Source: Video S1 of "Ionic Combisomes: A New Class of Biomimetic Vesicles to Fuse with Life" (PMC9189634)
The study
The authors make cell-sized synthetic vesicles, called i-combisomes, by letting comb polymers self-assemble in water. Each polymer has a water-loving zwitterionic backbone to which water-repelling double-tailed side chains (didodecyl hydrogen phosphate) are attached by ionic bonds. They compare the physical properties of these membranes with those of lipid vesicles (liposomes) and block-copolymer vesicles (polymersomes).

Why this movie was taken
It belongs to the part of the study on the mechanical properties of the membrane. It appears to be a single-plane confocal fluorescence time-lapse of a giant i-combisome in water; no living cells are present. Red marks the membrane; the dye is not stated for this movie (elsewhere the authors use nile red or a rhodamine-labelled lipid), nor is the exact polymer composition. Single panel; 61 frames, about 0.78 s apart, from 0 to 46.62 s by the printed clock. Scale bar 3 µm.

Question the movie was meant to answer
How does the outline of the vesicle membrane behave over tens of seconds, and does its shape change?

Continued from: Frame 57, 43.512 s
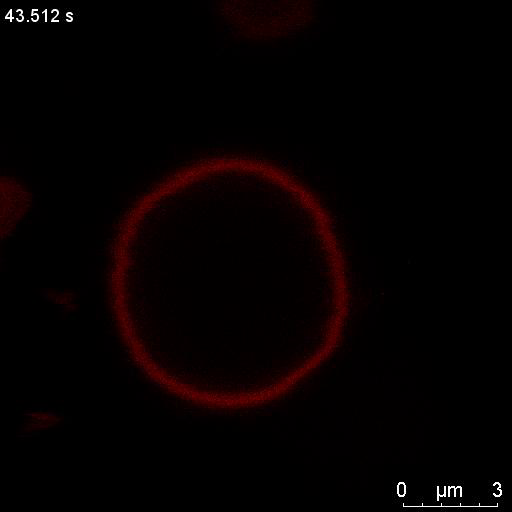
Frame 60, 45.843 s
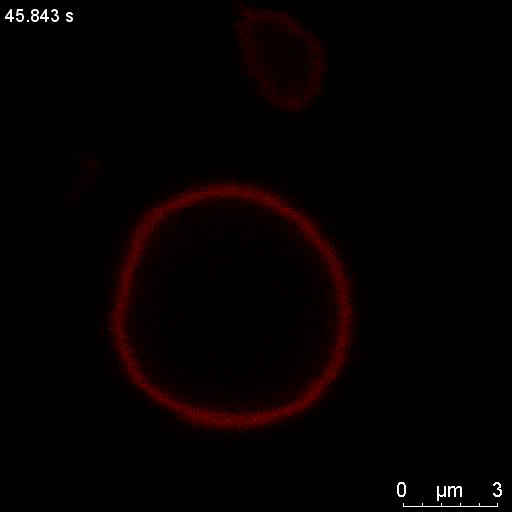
The membrane reaches a strong elongation for one frame, then spreads its slack into shorter bends on a nearly round section. The vesicle goes from about 7.5 by 7.1 µm to 8.1 by 7.0 µm at 44.289 s, then back to 7.5 by 7.1 µm. Its lower pole advances first and its upper pole follows a frame later, so downward motion during scanning may explain part of this brief stretch. The sharp side step at 44.289 s deserves similar caution.

The bends are firmer evidence: the flattened lower flank rounds out by 45.843 s, while the opposite upper flank, smooth one frame earlier, becomes straight to faintly concave between two blunt corners. The section is now about 7.3 by 7.2 µm, with area nearly unchanged from 43.512 s. This still fits thermal bending of a soft, low-tension membrane without net swelling.

A smaller neighbour shows a rim and dimmer lumen, and becomes teardrop-shaped within a frame. It may also be soft, though tumbling or scan motion could contribute; it stays over 2 µm away. The main rim remains continuous.

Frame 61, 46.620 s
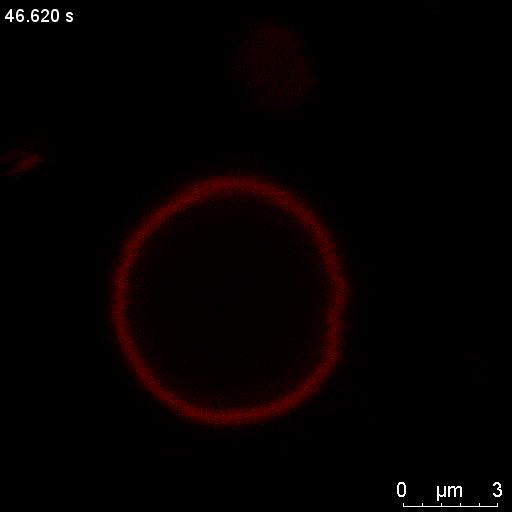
The membrane is still undulating as the movie ends: one set of short bends replaces another on a slightly tall section of about 7.5 by 7.1 µm. The flank that was straight to faintly concave bows outward slightly, while the membrane above it straightens. Across the vesicle, the smoothly curved side moves inward by up to about 0.25 µm, forming a shallow dent between a side bulge and a blunt lower corner. The dent has no counterpart at the same height opposite, so sideways motion during scanning does not explain it.

Over 46 s the outline has bent repeatedly in both directions, with no visible pore, bud or permanent dent. Elongations came and went around a slight lasting bias: sections averaged about 5% longer along one fixed direction, from an elongated average shape, weak flow or a small image stretch. Broad changes about that average lost their memory within about two frames, and short bends within about one. This fits thermal bending of a soft, low-tension fluid-like membrane, probably closer to lipid bilayers than to stiff polymersomes, though the outline alone does not give its bending stiffness. The small section lies within earlier reversible changes. The smaller neighbour fades to a dim patch, probably leaving focus.

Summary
The i-combisome is a closed membrane of comb polymers around a water-filled lumen. Probably, exposed zwitterionic backbones and buried dodecyl tails hold it together, and slack area plus low tension let thermal energy bend it. No motor or cytoskeleton is present.

The vesicle, about 7–8 µm across, undulated throughout the 46.6 s. Short bends usually changed within one or two frames, and flanks flattened, dented and bowed outward again, typically by under 0.1 µm and at most about 0.2 µm from the smooth oval. Broader elongations rode on a slight lasting bias: sections averaged about 5% longer along one fixed direction, and 50 of 61 were longer that way. The ovals held from about 10 to 14.8 s and from 16.3 to 23.3 s share that axis; the second peaked at about 8.1 by 7.0 µm (21.756–22.533 s) and was round by 24.087 s. Later ovals changed direction within seconds (25.641–28.749 and 31.857–35.742 s), and a strong stretch at 44.289 s lasted one frame. The final section, at 46.620 s, was slightly tall and dented on one side. The rim stayed continuous, with no visible pore, bud or permanent dent in this plane, and section area showed no net trend. The vesicle wandered about 0.4 µm per frame, as free Brownian motion in water predicts for this size, and this motion during scanning exaggerated side steps and length changes.

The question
The outline fluctuates continually and the shape does change, but reversibly: the vesicle alternates between nearly round, oval and faceted sections while staying closed. The movie answers this clearly. The nearly round section at 9.324 s, the elongated one at 21.756 s, the return at 35.742 s and the dented outline at 46.620 s show it best. It answers the mechanical interpretation only partly. Renewed bends, inward curvature on one flank without a match opposite, and width changes that vertical scan motion should hardly affect (about 0.16 µm standard deviation) fit thermal fluctuation of a soft, low-tension membrane, perhaps lipid-like. In a related vesicle built from peptide backbones with the same tails, contour fluctuations resembled those of liposomes [PMC12005736]. Bending stiffness is not measured here, however, and there is no liposome or polymersome control. Scan motion may account for around half of the variation in length, and weak flow in some intervals is not excluded.

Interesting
1. The vesicle was longer along one fixed direction on average, and broad changes about that average faded within about two frames. The ovals lasting several seconds therefore need no unusually slow bending wave. An elongated resting shape with spare area, weak flow, or a slight image stretch along one axis could cause the bias. Confidence in the bias is high, in its cause low. Rotating the scan direction, imaging a round bead, and adding tracer beads would separate these.

2. The section area varied reversibly, mostly within a few per cent but by up to about 11% between frames, and followed the length far more than the width. Whole-vesicle motion while the image is scanned probably explains much of this, with slack moving out of plane or focus shifts adding to it; net water exchange seems unlikely. Confidence is moderate. Faster or whole-field volumetric imaging would track total area and volume, and a trapped lumen dye would reveal leakage.

3. The smaller neighbouring vesicle was also non-spherical, becoming teardrop-shaped near 45.8 s. Softness may be general to this preparation, but tumbling, flow or scan motion could mimic it. Confidence is low. Fluctuation spectra from many immobilised vesicles, with liposome and polymersome controls, would test it.

